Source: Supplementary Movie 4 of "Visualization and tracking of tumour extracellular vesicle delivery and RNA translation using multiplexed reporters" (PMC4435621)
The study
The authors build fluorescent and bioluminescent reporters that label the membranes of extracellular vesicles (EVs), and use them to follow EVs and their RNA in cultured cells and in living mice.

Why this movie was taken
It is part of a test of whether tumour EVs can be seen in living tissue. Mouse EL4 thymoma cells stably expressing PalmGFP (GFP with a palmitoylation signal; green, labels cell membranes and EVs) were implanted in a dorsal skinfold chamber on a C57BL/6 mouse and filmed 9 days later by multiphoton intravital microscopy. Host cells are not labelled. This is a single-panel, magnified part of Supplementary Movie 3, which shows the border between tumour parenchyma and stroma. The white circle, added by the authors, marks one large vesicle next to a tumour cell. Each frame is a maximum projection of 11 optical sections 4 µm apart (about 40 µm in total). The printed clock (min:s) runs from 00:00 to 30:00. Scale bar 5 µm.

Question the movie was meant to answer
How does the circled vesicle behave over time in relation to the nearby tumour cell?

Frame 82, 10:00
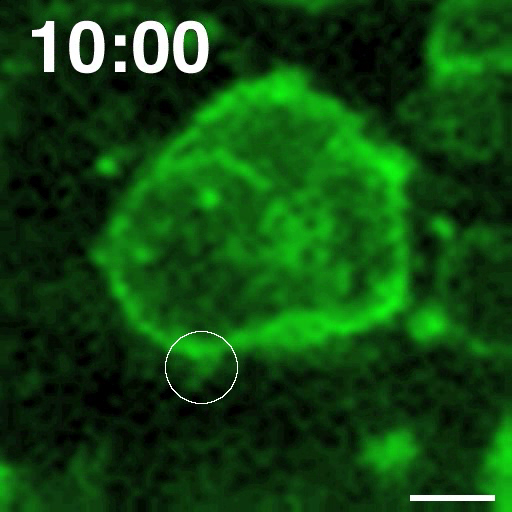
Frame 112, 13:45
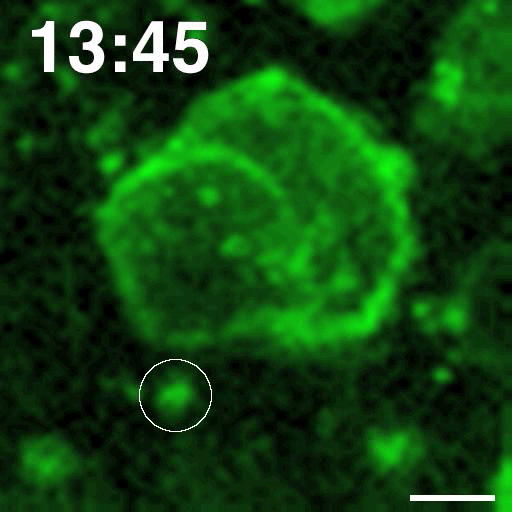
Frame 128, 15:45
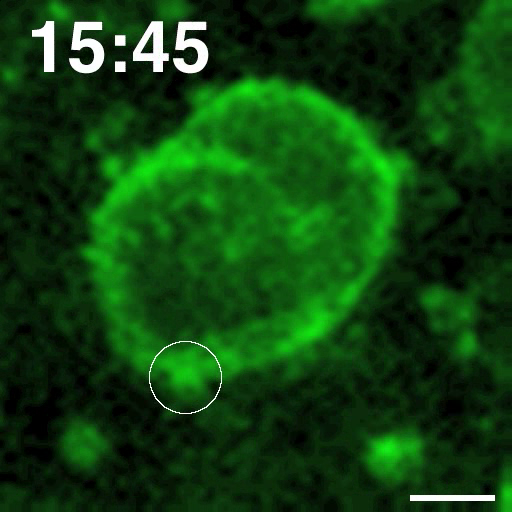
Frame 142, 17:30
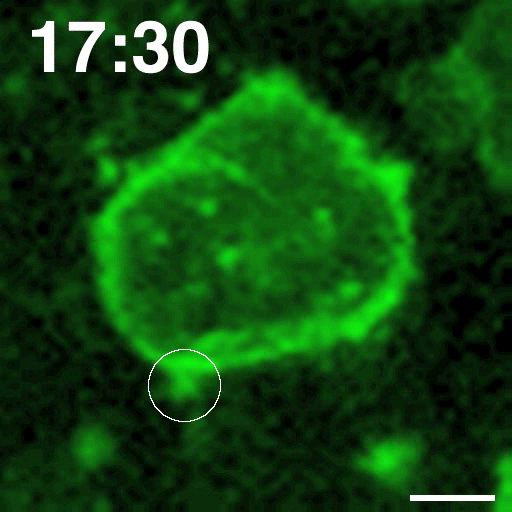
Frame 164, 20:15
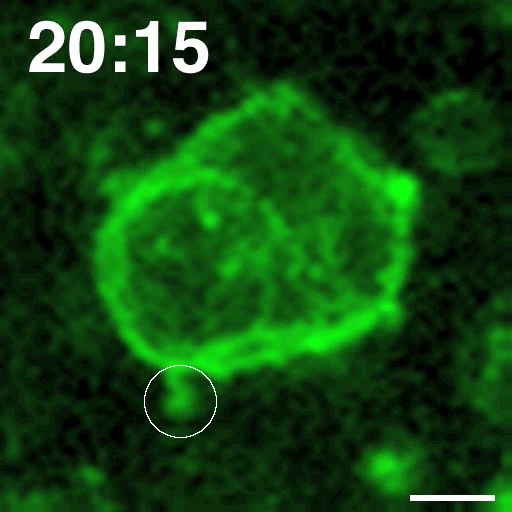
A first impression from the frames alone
The vesicle's one wide separation coincides with loss and re-formation of the thick doubled basal membrane. Seen: in most sampled frames the vesicle sits at the near end of a thick basal PalmGFP band, several micrometres long, that resolves at times into two lines. The band is strong at 12:00. It fades from the vesicle end at 13:30-13:45 and is almost gone at 14:30. It is a thin single rim at 15:15-16:15 and doubled again by 17:00-17:30. The vesicle is clearly apart at 13:30-15:15 and back by 15:45. The cell outline also becomes a smoother oblique oval at 15:15-16:15 and is angular again afterwards. Inference: what holds the vesicle may be the edge of a fold or cell-cell cleft, so opening that structure lets the vesicle swing out and restored outward pressure brings the rim back to it. The notes explain the local dimming as tilt and do not link vesicle release to the band. Tilt of the whole flank could produce both changes, and this is a single episode.

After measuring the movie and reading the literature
Vesicle separation overlaps a local tumour-cell membrane fade
In one episode on one tumour cell, a vesicle appeared to move off and come back while the nearby cell edge dimmed and re-brightened; the images cannot show whether the edge let go of the vesicle, and a local change in cell shape or depth is the likelier reason.

The decisive test cannot be run: without the unprojected stacks, vesicle distance and flank depth in 3D are unknown. A contour fit of the doubled outline was not made. Everything below concerns one episode on one cell.

A vesicle about 1 um across sits at the lower-left corner of a tumour cell, at the end of a thick, sometimes doubled membrane band. The first reader noticed that its one wide separation coincided with loss of the band, and suggested that a fold held the vesicle and opened. The coincidence is real. Band brightness drops from 184-196 to 87-116, and the vesicle is 2-4 um from the rim at 13:30-15:30, against at most 1.5 um elsewhere. Neither field-wide drift nor bleaching explains it.

The cause is another matter. The vesicle dims from 12:30, reaches background at 13:00, and a spot is then seen farther away: it may have left the sampled planes, or another vesicle may have been circled. Rim fading is not peculiar to this place; it occurs in two other sectors of this cell and in 5 of 7 usable control cells. Planes are 4 um apart, so a slanted flank could draw two lines, and an inner arc that nearly closes at 14:45 looks like a second outline. I therefore favour a local change of shape or depth, sampled coarsely, at about 60%. This is inference.

Several results go the other way. The fade is deepest at the vesicle's own corner, and this cell fades more than the controls (1.6% against 0.07-0.9% of sector-times). Outside the episode a dimmer band goes with a larger distance (rho -0.49, also within the early and late parts), though such data are autocorrelated. The rim advances about 1.5 um toward the spot before the return; the last step is a 2.6 um jump of the spot. The band was only partly recovered then. A random point has a bright spot within 3 um only 3% of the time, which favours the same vesicle.

So release by a fold is not supported, but not excluded (about 10%). Fig. 5c prints the separated phase and the weak rim without comment, while the text describes prolonged tethering. The nearest opened work beyond it is tetherin-held exosomes, a molecular tether, not a fold. What is left as new is the coincidence in one episode; no independent repeat could be tested. Interest is low.

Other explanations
On the band:
1. Fold or cleft holds the vesicle and opens to release it (first reader), about 10%. For: the one overlap (1 of 1), deepest fade at the vesicle, the negative distance-brightness correlation, and the rim's 1.5 um advance. Against: the vesicle signal is lost at the moment of supposed release; band is only partly recovered and single-looking at 15:00-15:30 while the rim already advances; the last step is a 2.6 um jump of the spot; late in the movie the vesicle is visibly offset while the band is doubled (a check median after 18:00 is 0.5 um, the less reliable a check gave 1-1.7 um). Band width correlates positively with distance in a check (+0.61), opposite to a release model, but negatively in a check, so it decides nothing.
2. A real reshaping of the cell without a vesicle-holding fold, possibly with an elastic tether, about 30%. The outline does become a smoother oval and no tether is visible.
On the vesicle (a separate question):
3. Same vesicle throughout, about 65%; another vesicle picked up by the circle, about 35%. For a switch: signal gap, then the largest jump; 22-37% of bright spots in Movie 3 have no partner within 2.5-1 um one step later. Against: a bright spot lies within 3 um of a random dark point only 3% of the time, the detached spot persists for 9 images, and it goes as the bump returns.
4. Drift, bleaching or display scaling, under 3%.

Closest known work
Nearest opened: PMC4435621 (the source): same cell, vesicle, tethering and separated frames; it does not link separation to the membrane band. Left as new: only that one-episode coincidence.
PMC5033606 (opened, passages): tetherin holds exosomes on HeLa cells; same in cell-surface retention, differs in small exosomes and a molecular tether, with no fold.
Openings only: PMC12712889, PMC12287793 (tetherin-retained exosomes); PMC5499208 (maximum projection can create artefacts that mislead); PMC7187339, PMC7318612 (multiphoton motion and z-motion artefacts); PMC11187097 (migrasomes on retraction fibres; no fibre is seen here).

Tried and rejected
Automatic rim masks failed at 13:15-14:00 and 24:45-25:30; redone and spot-checked by eye in a check, with five points (4:45-6:15) excluded for merging with a neighbour. A check returned nothing.
Of eight control cells, one (h) was dropped for faulty tracking; among the other seven, lasting fades occurred in c, d, e, f, g and not a, b.
First spot analysis was mostly noise; replaced by a check.
My first version said the rim did not move out toward the vesicle and that the dim sector travelled smoothly along the rim. Both were too strong: the rim advanced about 1.5 um, and the sector angle is irregular before 13:15.
The upper-left punctum is not a clean counterexample: it was tracked, but its distance to the rim was not measured, and it sits near where the inner arc meets the outline (visual).
Late dim sectors are far from the vesicle, so they do not test release.

